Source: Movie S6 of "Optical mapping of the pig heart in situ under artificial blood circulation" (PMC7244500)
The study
The authors develop high-resolution optical mapping of electrical activity in the hearts of anaesthetised, open-chest pigs, using voltage-sensitive fluorescent dyes, with the heart left in the body.

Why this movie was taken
It belongs to a series in which one heart is paced at different periods (500 to 200 ms); here the period is 200 ms. The pig is on artificial blood circulation and contraction is suppressed with blebbistatin. The dye is di-4-ANBDQBS, whose fluorescence changes with membrane voltage. Left (green): excitation 532 nm, emission about 640 nm. Middle (red): excitation 660 nm, emission 720 nm. Right (blue): ratio of the two signals. Colours are display colours. Green light penetrates heart muscle less deeply than red. The view is the anterior surface (right ventricle, anterior interventricular sulcus, left ventricle), about 55 × 55 mm. The pacing site is not stated for this movie. Frames are 2 ms apart; the printed clock runs from 2 to 1000 ms. Scale bar 10 mm.

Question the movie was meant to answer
How does electrical excitation spread over the heart at this pacing period, and how do the green, red and ratio recordings compare from beat to beat?

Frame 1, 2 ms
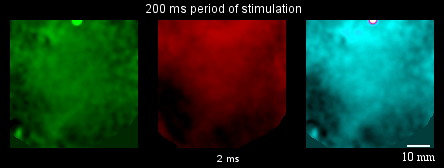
The pig's ventricular wall is a sheet of myocytes electrically coupled by gap junctions. A stimulus opens sodium channels in the first cells, local current brings their neighbours to threshold, and a wave of depolarization crosses the muscle. Calcium current then sustains each cell's plateau until potassium currents repolarize it. Blebbistatin blocks myosin, so the cells still fire but barely contract, and di-4-ANBDQBS in their membranes reports voltage. Green excitation samples shallower muscle and red deeper muscle. The ratio should cancel changes the two recordings share, such as residual motion.

Pacing every 200 ms leaves the myocytes little diastole in which to recover sodium channels and handle calcium. The test is whether every stimulus captures, and whether conduction or action potentials vary from beat to beat.

At 2 ms the ventricles are electrically uneven. If brighter means more depolarized, as is likely, muscle toward the upper edge (probably the base) and through the centre is partly depolarized, while the lower-left region, probably right ventricle, is nearest rest. All three recordings share this gradient, which argues for a real voltage difference, though one frame cannot separate an arriving wave from late repolarization. The saturated spot at the upper edge is absent from the red recording, so it may be a stimulus marker or artefact rather than a focus of excitation.

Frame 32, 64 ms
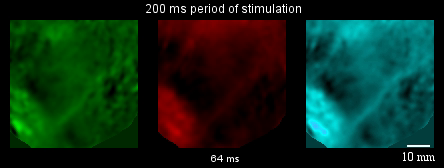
A new action potential is now crossing the right ventricle from its lower-left corner while the previous beat is still repolarizing ahead of it. The corner myocytes depolarize by 22 ms, and each recruits the next through gap junctions, so by 64 ms a sharp-edged excited region reaches about 15 mm inward. All three recordings show this front, which argues that it is real voltage. Meanwhile the muscle toward the upper edge and centre dims gradually, as expected when potassium currents end the plateau. This settles the earlier ambiguity: the initial gradient was late repolarization.

The front covers roughly 10 mm in 42 ms, about 0.2–0.3 m/s, slow for ventricular muscle. At this period it probably enters cells whose sodium channels have only partly recovered, though propagation across the fibres could also slow it. The stimulus probably lies at or beyond that corner. The upper-edge spot vanished by 12 ms without launching a wave, which supports a marker or artefact.

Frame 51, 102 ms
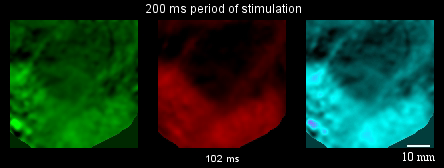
The excitation has now reached the left ventricle, as a second front rather than by simple extension of the right ventricular one. From about 66–72 ms, left ventricular myocytes along the lower edge depolarize almost together across a broad strip, while muscle just beside the sulcus is still unexcited. The strip then spreads toward the base and joins the right ventricular excitation by about 90 ms. Such an arrival suggests that the wave came through muscle out of view, deeper in the wall or around the apex, perhaps helped by Purkinje fibres.

The new front covers about 11 mm in 24 ms, roughly 0.4–0.5 m/s, whereas the right ventricular front still creeps at about 0.2 m/s. Fibre direction, better sodium channel recovery or oblique arrival from depth could explain the difference.

The basal muscle ahead keeps repolarizing, regaining excitability before the wave arrives. All three recordings agree on this sequence. The right ventricular hot spots, bright in green excitation and ratio but not in red, are probably local artefact.

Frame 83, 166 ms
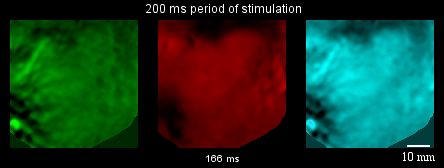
The action potential has now swept most of the anterior ventricles, and its tail has entered view. From 102 to 166 ms the right and left ventricular fronts converge across the central muscle, leaving a V-shaped unexcited notch that shrinks toward the presumed base. By 166 ms only a small patch at the upper edge remains near rest.

The left ventricular front still moves at about 0.4–0.5 m/s and the right at about 0.25 m/s. The tip of the notch moves faster, but its motion reflects two fronts merging.

Meanwhile the first-excited right ventricular corner repolarizes. In red it is half repolarized by about 120 ms, about four-fifths by about 140 ms and clearly dark by 166 ms, so its action potential lasts roughly 100 ms at half height and 120–140 ms nearly to rest. Potassium currents probably now outweigh declining calcium current, giving these cells perhaps 60–80 ms to recover before the next beat. The corner hot spot, still bright in green and ratio, does not follow this repolarization, supporting artefact.

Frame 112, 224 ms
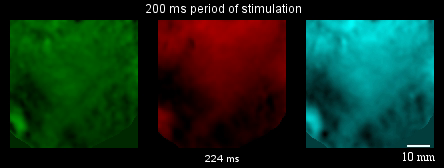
The right ventricular corner fires again while the base is still depolarized, so two successive action potentials share the anterior wall. The last basal myocytes are excited by about 190–194 ms. That makes activation of this view take roughly 170 ms, nearly the whole pacing period.

Repolarization broadly follows the order of excitation. The resting zone enlarges from the right ventricular corner, and left ventricular muscle along the lower edge is half repolarized by about 175 ms and nearly at rest by 194 ms, roughly 100 and 120 ms after it fired. Similar durations at the two sites suggest that activation time, rather than large differences in potassium currents, largely sets the gradient.

Corner myocytes begin to brighten in the red recording at about 206 ms, and more widely by 216–224 ms, after roughly 60 ms of recovery. In green and ratio the hot spot fades in the same moments, which obscures this onset. The corner's return about 200 ms after its first firing indicates capture of this stimulus. The upper-edge spot recurs from about 194 to 208 ms, just as the corner fires and without launching a wave, favouring a stimulus marker over random artefact.

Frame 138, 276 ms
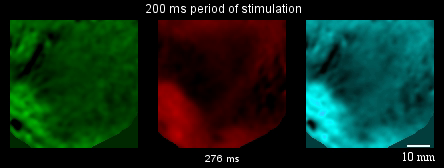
The second stimulated beat is repeating the first, which argues for one-to-one capture with stable conduction over these two beats. Right ventricular myocytes again recruit their neighbours outward from the corner, and by about 264 ms the excited region reaches roughly 15 mm inward, as it did at 64 ms. The front advances about 10 mm in 52 ms, still near 0.2 m/s. By 276 ms left ventricular myocytes along the lower edge fire as a separate strip, 200 ms after their previous excitation, so the unseen route to them probably conducts as before.

Ahead of both fronts, the central and basal muscle repolarizes, most clearly in the red recording, as potassium currents end the previous action potential.

The corner hot spot is now a dark hole in green and ratio, and a dark streak emerges in upper right ventricle, both weak or absent in red. These are probably local optical effects, perhaps residual motion around vessels, which the ratio fails to cancel.

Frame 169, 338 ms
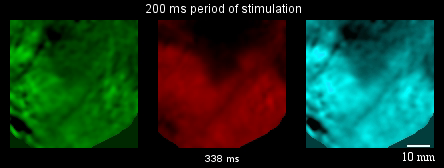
The second beat completes the same two-front pattern as the first, supporting stable conduction without visible block so far. Left ventricular myocytes extend their excited strip toward the base and meet the right ventricular wave by about 286–290 ms. The fronts then enclose a V-shaped notch of unexcited muscle. The left ventricular front again moves at roughly 0.4–0.5 m/s and the right at 0.2–0.3 m/s, so this difference is reproducible.

A dim diagonal line persists after muscle on both sides fires. It follows the course of a large artery in this study's dye-loading recording, so it probably marks the interventricular sulcus, where vessel and fat weaken the signal, rather than a line of block.

Basal muscle, last excited near 194 ms, is nearly dark in red by 318 ms, so it recovers before the wave arrives. Right ventricular corner myocytes are already past half repolarization in red by about 325 ms, 110 ms after firing, close to the first beat. In green and ratio, the corner was bright last beat but is now an enlarging dark hole; this mismatch favours local artefact over electrical alternans.

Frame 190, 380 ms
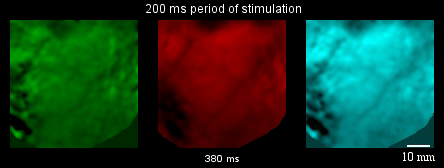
The second action potential has nearly finished activating the basal muscle, while the right ventricle where it began is already recovering. Between 338 and 380 ms the two fronts close the notch, leaving only a small unexcited patch at the upper edge. The tip retreats just over 20 mm in 42 ms, near 0.7 m/s at first and then about 0.4 m/s. The fast phase probably reflects two oblique fronts colliding rather than faster cell-to-cell conduction. The last patch lags much as in the first beat, again without visible block.

Behind the wave, right ventricular repolarization spreads from the corner roughly 10–15 mm along the outer edge in red, and left ventricular muscle along the lower edge is about half repolarized by 376 ms, some 100 ms after firing. Potassium currents are thus ending action potentials roughly in firing order. The mottled darkening in green and ratio now partly overlaps this recovering zone, so some of it may be real repolarization, though the corner hole came too early to be explained that way.

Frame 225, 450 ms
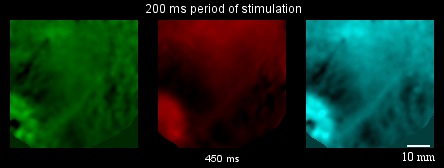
The right ventricular corner captures a third stimulus while the second action potential still holds the base depolarized. Corner myocytes begin to brighten in red at about 408 ms, 200 ms after the previous onset, and clearly fire by 418–426 ms. Their excitation reaches roughly 12 mm inward by 450 ms, again near 0.2–0.3 m/s. Three similar onsets argue for regular capture without obvious conduction alternans here.

Ahead of the front, potassium currents are returning right ventricular muscle to rest. Left ventricular myocytes along the lower edge are mostly repolarized by about 392 ms, roughly 120 ms after firing. The last basal patch fires by about 392 ms, so successive beats again overlap in view.

The sulcus line, dim among excited muscle, now looks brighter than its repolarizing neighbours. A weak voltage signal from fat and vessels could explain both, although delayed repolarization is possible. The corner hole shrinks as the corner fires, more fully in ratio than in green, where its core stays dark. Those recordings therefore carry real voltage around it, probably superimposed on an artefactual change.

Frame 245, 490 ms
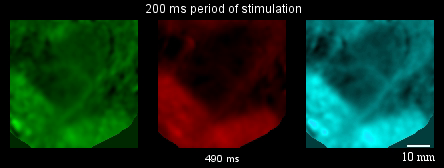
The third stimulated beat repeats the first two, with the excitation again reaching the left ventricle as a separate front. Left ventricular myocytes along the lower edge fire at about 464–476 ms, 200 ms after each previous firing, and within 14 ms their strip widens by about 6 mm, near 0.4 m/s. The unseen route thus conducts with the same delay each time, which argues against alternans there.

The right ventricular front advances only about 7–8 mm in 40 ms, still near 0.2 m/s. It flattens from a curved to a nearly straight edge, as expected of a wave expanding away from its source. It now merges with the left ventricular excitation near the lower edge.

Ahead, central and basal muscle dims in all three recordings as the second action potential ends, restoring excitability before the fronts arrive. The sulcus line changes less than its neighbours meanwhile, favouring weak voltage modulation over delayed repolarization. In green and ratio the corner turns from dark to bright, in green at about 478 ms, some 460 ms after it first brightened. That is not a multiple of the 200 ms period, so the spot probably follows something other than the paced action potential.

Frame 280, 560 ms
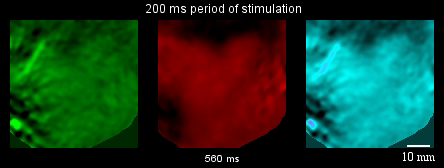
The third action potential has now spread over most of the anterior wall, and the muscle it reached first is already repolarizing. The right and left ventricular fronts again squeeze the unexcited notch toward the base. Its tip retreats at about 0.3 m/s until 536 ms, then roughly 0.7 m/s as the oblique fronts close. By 560 ms only a basal band along the upper edge remains near rest, much as 400 ms earlier, so conduction still shows no obvious block or alternans.

Right ventricular corner myocytes are half repolarized in red by about 520 ms and clearly dark by 560 ms, giving action potentials similar to the first beat's.

Green and ratio instead keep the corner spot bright with dark patches beside it, and develop an intensifying streak in upper right ventricle, weak in red. The corner spot was dark on the second beat. Residual motion shifting vessels explains this better than changing voltage, because red follows the action potential at the same place. The spot's roughly 460 ms return suggests a slower mechanical rhythm rather than contraction locked to every second beat.

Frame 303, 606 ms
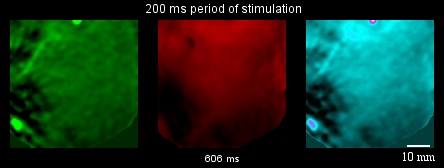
The third action potential finishes activating the visible muscle just as recovery spreads behind it. Between 560 and 590 ms, basal myocytes fire in turn and the resting band retreats about 10 mm, near 0.3–0.4 m/s. The last patch fires by about 590–598 ms, close to 400 ms after the same step of the first beat, so this beat also completes without visible block.

Repolarization follows firing order. In red, the resting right ventricular zone expands inward and along the outer edge. Left ventricular muscle along the lower edge is half repolarized by about 578 ms and mostly at rest by 590 ms, roughly 100 and 115 ms after firing, restoring excitability where the next wave should pass. The corner has not clearly fired again by 606 ms.

The saturated upper-edge spot returns at about 596 ms, still without launching a wave. Its timing near the last basal firing is coincidental: in this heart paced at 500, 400 or 300 ms it lights once per stimulus while the base is at rest. It therefore marks the stimulus rather than a local action potential.

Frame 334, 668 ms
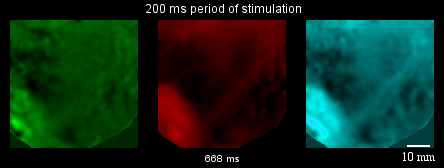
The right ventricle captures a fourth stimulus while potassium currents finish ending the third action potential ahead of it. Corner myocytes begin to brighten in red at about 606–616 ms, 200 ms after the previous onset, and clearly fire by 626 ms. Their wave reaches about 15 mm inward by 668 ms, as it did near 64 and 264 ms. From 638 ms the front advances at only about 0.15–0.2 m/s and straightens as before, so four beats now show one-to-one capture without obvious conduction alternans.

Central and basal muscle dims in all three recordings, leaving only the presumed base partly depolarized. Left ventricular myocytes along the lower edge are just beginning to brighten at 664–668 ms, which fits their usual later arrival.

The upper right ventricular streak and dark mottling in green and ratio fade as this muscle recovers, partly before the front arrives. Residual motion could explain them, although fading voltage signals could contribute. The new front then appears in all three recordings.

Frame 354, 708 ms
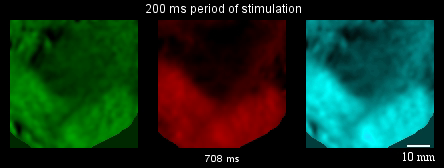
The fourth beat again reaches the left ventricle by its separate route, extending regular conduction without visible block. Left ventricular myocytes along the lower edge depolarize by about 674 ms, close to 200 ms after the previous arrival, and form a broad excited strip by 682 ms. The front's outer side covers about 15 mm by 708 ms, near 0.5–0.6 m/s, while the part beside the sulcus lags. Fibre direction or the timing of arrival from depth could explain this. The right ventricular front remains near 0.2 m/s, and the two waves now meet below an unexcited notch.

Ahead, potassium currents return the central basal muscle almost to rest by 702–708 ms in red, roughly 110 ms after it fired.

The corner spot turns from bright to dark in green at about 682 ms, 460 ms after it last did so near 222 ms, and the ratio follows. Its dark-to-bright change also took about 460 ms to recur. Alternation on every second beat would repeat at 400 ms, so this is probably a slower motion independent of pacing. Red shows only a weak counterpart, so electrical alternans is unlikely.

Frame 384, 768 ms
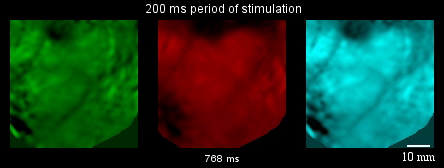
The fourth action potential now covers almost the whole view, leaving only basal muscle at the upper edge near rest, while the right ventricular corner is already recovering. The right and left ventricular fronts close on the central notch, most clearly in red. Its tip retreats at about 0.2–0.3 m/s until 738 ms, then at roughly 0.5–0.8 m/s, again probably because two oblique fronts are merging. The remaining patch resembles the one at 166 ms, so four beats have now reached this stage without visible block.

Corner myocytes are half repolarized in red by about 727 ms and dark by 768 ms, so potassium currents return them nearly to rest about 120–140 ms after firing. Left ventricular muscle along the lower edge has by then lost roughly two-fifths of its depolarization.

In green and ratio, the corner hole enlarges before red dims, as on the second beat. The sulcus line also looks darker on these two beats than on the first and third. A motion repeating every 460 ms or so would fall in similar phases on alternate beats, so this need not be mechanical alternans; motion was not measured. Mottling also appears in left ventricular red, so that recording is not free of artefact.

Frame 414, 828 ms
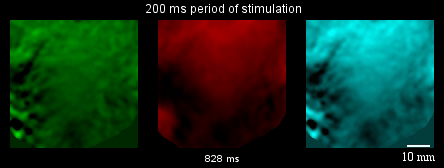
The fourth action potential reaches the last basal muscle while its tail spreads behind it, and the right ventricle captures a fifth stimulus. The basal patch shrinks and fires by about 788–798 ms, 200 ms after the third beat's finish.

Left ventricular myocytes along the lower edge are half repolarized by about 778 ms and mostly at rest by 788–798 ms, 115–125 ms after firing. Their recovered zone joins the right ventricular one by 808–828 ms in red, while the base stays depolarized. Potassium currents thus prepare the next wave's path just in time: corner myocytes fire in red by 818 ms and recruit muscle about 7 mm inward by 828 ms.

In green and ratio, tissue around the corner holes brightens then too, so voltage still contributes there. The sulcus line fades into its repolarizing neighbours, supporting weak voltage modulation. The upper-edge spot lasts only from about 796 to 808 ms although its surroundings stay depolarized, as a stimulus marker should, and the corner fires within about 20 ms of it.

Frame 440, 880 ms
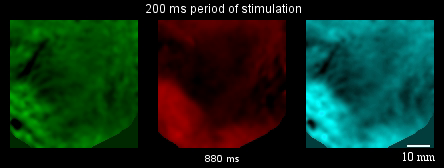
The fifth beat is following the same route as the previous four, so capture and conduction remain regular at this short period. Right ventricular myocytes recruit about 10 mm of new muscle between 828 and 880 ms, most clearly in red, again near 0.2 m/s. Left ventricular myocytes along the lower edge begin to fire by about 872 ms, close to 200 ms after the fourth arrival. By 880 ms their broad strip meets the right ventricular excitation, so the unseen route has kept its delay over five beats.

Ahead, potassium currents carry central and then basal muscle toward rest, and the base dims last because it fired last.

Smaller dark holes near the corner fill as the wave passes, supporting voltage in green and ratio too. The main hole only shrinks, whereas at this stage of the third beat it was already turning bright. The corner change is therefore slipping later against the beat, as a rhythm of about 460 ms would, and is not locked to every second stimulus. Red shows no comparable electrical difference.

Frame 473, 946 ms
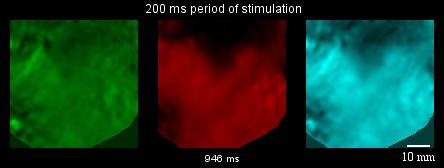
The fifth action potential has spread through both ventricles toward the base, repeating the earlier pattern without visible block. Left ventricular myocytes carry their strip baseward at about 0.5 m/s between 890 and 914 ms, while the right ventricular front stays near 0.2 m/s. In red, the notch tip retreats about 6 mm from 902 to 934 ms, then roughly 8–10 mm in the next 12 ms, again probably because two oblique fronts collide. By 946 ms mainly basal muscle remains unexcited.

Right ventricular corner myocytes are half repolarized in red by about 926 ms, roughly 110 ms after firing, and dim further by 946 ms, so potassium currents end their plateau on the usual schedule.

In green and ratio, the corner hole instead vanishes between about 926 and 940 ms and a bright spot appears by 946 ms. Its bright onsets now number three, near 20, 478 and 940 ms, each about 460 ms apart. This regular interval differs from two pacing periods, which weakens mechanical or electrical alternans and favours motion driven by another rhythm. A nearby dark streak also fades and gives way to a bright one, consistent with residual motion.

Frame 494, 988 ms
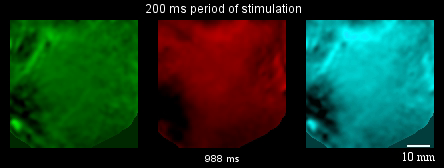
The fifth action potential has almost finished exciting the visible base while its tail opens behind it, so all five beats have crossed this view at 200 ms without visible block. Basal myocytes fire in turn, and in red the notch tip retreats about 10 mm between 946 and 966 ms, near 0.5 m/s, then at roughly 0.3–0.4 m/s as the merged front flattens. Only a sliver at the upper edge stays unexcited.

Potassium currents meanwhile repolarize right ventricular myocytes, whose resting zone reaches about 12 mm inward in red by 988 ms. Left ventricular muscle along the lower edge is half repolarized by about 980 ms, again roughly 100–105 ms after firing.

Dark mottling in green and ratio now overlaps that resting zone, so it is probably partly real repolarization. The corner spot stays bright without a red counterpart, and the streak is much stronger than in red, which fits residual motion on a rhythm of about 460 ms better than electrical alternans. The basal band brightening behind the front also appears, more weakly, in red, so it is at least partly voltage.

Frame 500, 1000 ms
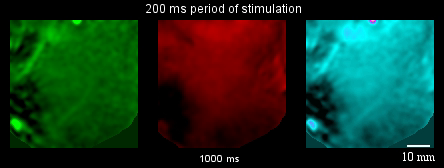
The fifth action potential finishes exciting the visible base as repolarization spreads behind it. The last basal myocytes fire by about 992–998 ms in red, 200 ms after the fourth beat's finish. Potassium currents meanwhile return right ventricular myocytes to rest, and left ventricular muscle along the lower edge dims in all three recordings, leaving the base most depolarized, as at 2 ms. The sulcus line again stands out slightly against its dimming neighbours, as weak voltage modulation would predict. The corner has not refired by 1000 ms, and on the established schedule it would begin at about 1006–1010 ms.

The upper-edge spot grows from 996 to 1000 ms in green and ratio only, marking the next stimulus.

Overall, five beats conduct one-to-one along the same route, with activation times repeating within a few milliseconds and no visible block. Red follows voltage most consistently. In green and ratio, the corner and much of the right ventricle also vary with a period of about 460 ms rather than 400 ms. This is probably residual motion on a rhythm independent of pacing, which the ratio does not remove, rather than alternans.

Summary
The pig's ventricular myocytes pass excitation to one another through gap junctions: sodium current fires each cell, calcium current holds the plateau, and potassium currents end it. Di-4-ANBDQBS reports these voltage changes while blebbistatin suppresses contraction. At 2 ms the base was still repolarizing from an earlier beat. A spot at the upper edge marked a stimulus every 200 ms, and within about 20 ms of each one an action potential entered at the right ventricular corner, five in all. Each crossed the right ventricle at about 0.2–0.3 m/s. Some 55–60 ms after each onset, left ventricular muscle along the lower edge fired as a separate strip, whose front moved at about 0.4–0.5 m/s. The two fronts merged, closed a V-shaped notch and excited the last visible basal cells about 190 ms after the stimulus. Repolarization followed roughly in firing order, half complete about 95–110 ms and nearly complete about 110–135 ms after local activation, so each wave entered recovered muscle while the base was still depolarized from the previous beat. At 1000 ms the voltage pattern again resembled that at 2 ms.

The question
The movie largely answers how excitation spreads: from the right ventricular corner, joined by a separate left ventricular front (276 ms), then toward the presumed base (560, 768 ms). All five beats captured, and red activation times repeated within a few milliseconds, although the pacing site itself lies at or beyond the corner. The comparison of recordings is less complete. All three show the main fronts, but red shows repolarization most cleanly. Green and ratio carry a corner spot and a stronger right ventricular streak that change between beats (dark at 276 ms, bright at 560 ms), with only weak red counterparts. These changes repeat about every 460 ms, not every 400 ms, so they are not locked to alternate beats. The ratio does not remove them. Green samples shallower muscle, and the ratio may hide alternans confined to one layer (PMC7698624), so a small layer-specific alternans cannot be excluded without electrode or motion recordings.

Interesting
First, conduction is strongly slowed by rapid pacing. Here right and left ventricular fronts differ about twofold in apparent speed and activation of the view takes about 170 ms from the first corner firing. In the same heart paced at 500 ms (Movie S2), nearly all of the view activates within about 70 ms, and mid-right and left ventricular apparent speeds are both near 0.9 m/s. Fibre direction alone therefore does not explain the slow right ventricle; incomplete sodium channel recovery probably contributes. Transmural electrodes and fibre mapping would test it.

Second, at 250 ms (Movie S5) a separate site in upper right ventricle fires at about 60–70 ms, ahead of the spreading front, but at 200 ms no such breakthrough appears and the region waits for the slow wave. A Purkinje or intramural route may fail or slow at this period. The contrast is clear, the cause a guess. Endocardial and Purkinje recordings would test it.

Third, the roughly 460 ms rhythm in green and ratio fits motion that is independent of pacing, such as atrial beating or pulsatile pump flow. A similar period appears in the 250 ms movie, where it is hard to separate from alternans. My confidence that it is not 200 ms alternans is moderate, because only two cycles were recorded. Motion tracking, an atrial electrogram and pump pressure would test it.

Finally, crossing this view takes nearly a whole period, leaving the corner only about 60–80 ms of recovery. Whether the heart is close to block or reentry remains speculative; shorter periods or premature stimuli with panoramic mapping would test it.

